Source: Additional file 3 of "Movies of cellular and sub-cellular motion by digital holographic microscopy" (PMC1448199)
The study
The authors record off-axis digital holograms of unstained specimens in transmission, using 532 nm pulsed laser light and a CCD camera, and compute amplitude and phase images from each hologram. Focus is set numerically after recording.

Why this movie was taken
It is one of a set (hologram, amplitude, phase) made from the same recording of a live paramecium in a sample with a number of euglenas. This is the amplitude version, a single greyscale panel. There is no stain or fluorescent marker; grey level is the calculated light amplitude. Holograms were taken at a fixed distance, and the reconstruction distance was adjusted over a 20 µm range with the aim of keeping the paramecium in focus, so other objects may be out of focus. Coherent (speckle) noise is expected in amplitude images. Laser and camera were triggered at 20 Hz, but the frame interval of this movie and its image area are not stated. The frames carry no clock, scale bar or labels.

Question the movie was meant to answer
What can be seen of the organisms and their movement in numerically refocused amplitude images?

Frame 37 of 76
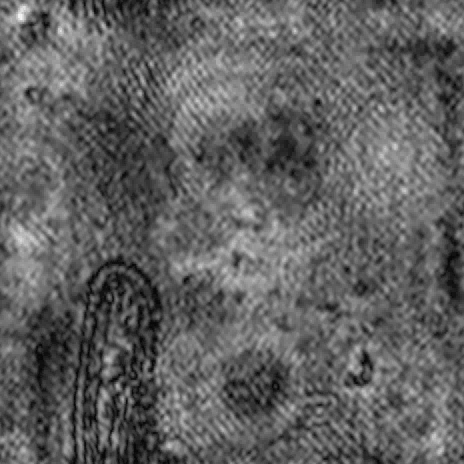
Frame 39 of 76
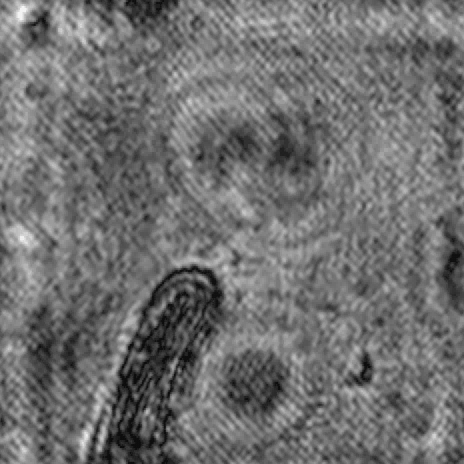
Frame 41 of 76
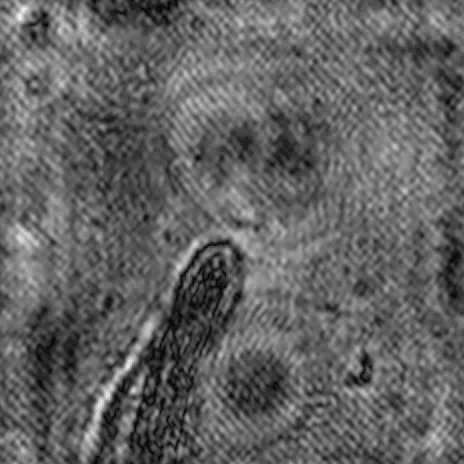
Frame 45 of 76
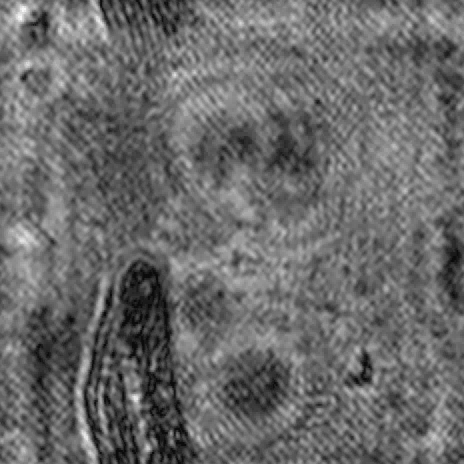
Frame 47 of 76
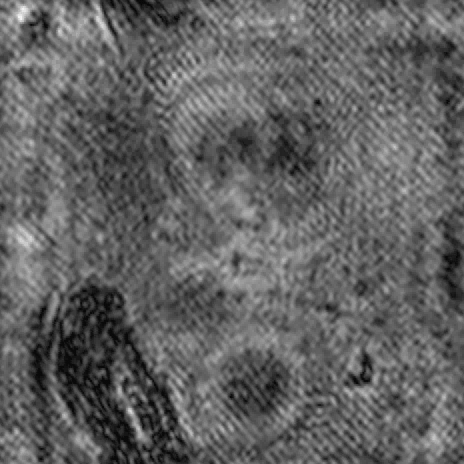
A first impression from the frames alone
The front looks different on opposite sweeps, as expected for a cone traced in depth. Seen: on sweeps toward one side (frames 37-39 and 53-55) the front has a crisp, often double rim. On the opposite sweep (45-51) the tip turns dark and granular and the rim breaks up. Known: in an avoiding reaction the anterior circles around a nearly fixed rear. Inference: opposite passes lie at different depths, so sharpness tracks the out-of-plane half of a cone. This goes beyond the notes, which treat sharpness changes as a nuisance. Caution: the reconstruction distance was changed between images, and there are only about one and a half cycles.

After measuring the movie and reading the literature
Paramecium's front darkens on one turning swing
As one paramecium turned, its front looked sharp on swings one way and dark and grainy on the swing the other way, and recalculating the holograms shows this was not caused by a changed focus setting but only partly supports a swing through depth, a movement already described for this cell.

A paramecium that meets trouble backs up and swings its front around before swimming off. In this movie of one cell and one turn, the front has a crisp rim in frames 37-41 and 53-55 and is dark and granular in 45-49. Three of 4 leftward images are darker at the tip than all 5 rightward ones; frame 43 is a tie. Each image is stored twice, so 11 distinct images carry the evidence.

The first reader feared that changes of calculated focus explained it. They do not. I recalculated the holograms and found that one distance reproduces 38 of 38 distinct images, with a match sharp enough to notice a 3-unit change. The paper says distances were adjusted; in this file they were not.

The proposed cause, a cone traced in depth, is only partly supported. Its specific prediction, depth a quarter cycle out of step with sideways angle, was not significant in 2 of 2 tests (rho 0.49, p = 0.18; -0.17, p = 0.67). The depth of greatest mean amplitude at the tip is 92-104 in 35-43, 60-80 in 45-49 and 84-92 in 53-57, while 7 of 7 forward-swimming images give 92-100. Rightward and leftward means are 97 and 76 (p = 0.03, frames chosen with the claim in mind). In 3 of 3 images 45-49 the tip lies to the same side of the body by two estimators, which suggests a tilt. But the falling-edge estimator separates the sweeps by only 3 units (p = 0.31). A spike-in showed that it does follow a 30-unit shift in 6 of 6 images, so its weak response counts against a large swing. It shows about 11 units between 35-41 and 45-49 and no return afterwards, as a drift would. The spill score and a disc-amplitude maximum did not separate the sweeps either.

Frames 45-49 become fully crisp at no depth, and refocusing recovers only part of the lost brightness. Foreshortening of a steeply tilted front, or body roll, probably adds to any defocus. Which of these dominates is untested. The rear pivot lies outside the field, and there is no second turn or length scale.

The movement itself is known. A 2023 study describes the avoiding reaction as a three-dimensional rotation of the body around its posterior end, and a model tilts the spin axis during the turn, following Jennings. The source paper does not mention the turn. What is left is a cautious reading of a known behaviour in old holograms, and the finding that this movie was calculated at one fixed distance.

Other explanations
1. Reconstruction distance changed between images: refuted, 38 of 38 at one distance. Under 3%.
2. Roll, oral-groove view or foreshortening makes the front darker and more scattering with little change of depth. For: 45-49 become fully crisp at no depth (3 of 3); refocusing raises disc amplitude only to 0.65, 0.67, 0.61, against 0.72-0.82 in 37-41; falling edge hardly separates the sweeps. Against: peak shift and tip-body order in 45-49. About 20% as sole cause; probably a contributor.
3. Slow drift of the tip in depth, not a cycle. For: falling edge declines from 127-132 (35-41) through 114-121 (45-49) to 104-124 (53-57). Against: peak estimates return to 84-92 and the rim is crisp again. About 12%.
4. Static dark object, speckle or laser energy at lower left. For: the object lies near the tip in 47-49 and the peak plateaus are broad there. Against: the darkness survives background division. About 5%.

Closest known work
Nearest: PMC10206458 (opened, passages). It states that in the avoiding reaction Paramecium swims backward and then performs a three-dimensional rotation of its body around its posterior end, and that about 21% of reorientations occurred perpendicular to the observation plane. Same: out-of-plane turn. Differs: dark field, no depth measurement in the passages read. Left as new: only that one turn can be partly examined in depth from old public holograms.
PMC9946239 (opened, passages): model in which the spin axis tilts during the turn (13 degrees in free swimming, up to 90 in strong reactions, following Jennings 1904).
PMC8208649 (opened): no match for cone, pivot, swings, gyrat.
PMC8531007 and PMC11051601 (abstracts only): 3D tracking of Tetrahymena, and holographic microbe tracking; different question.

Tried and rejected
Matching without a shift (r about 0.1) failed because released images are offset by 10 px. Gradient, Tamura and participation scores were erratic. The first mean-amplitude run gave out-of-range values in 47 (22) and 49, later limited to the range 52-136. Spill score: jittery, and partly against the claim. Disc-amplitude maximum: no separation of sweeps. Radial kymographs: no clean tip vertex. Static debris gave 105-153 with a gradient score, so it is no depth standard. Files 5 and 6: one distance in 8 of 8 images tested. Objects at the opposite edge in frames 33-57 look like wrap-around of the cell in the calculation (inference, untested).

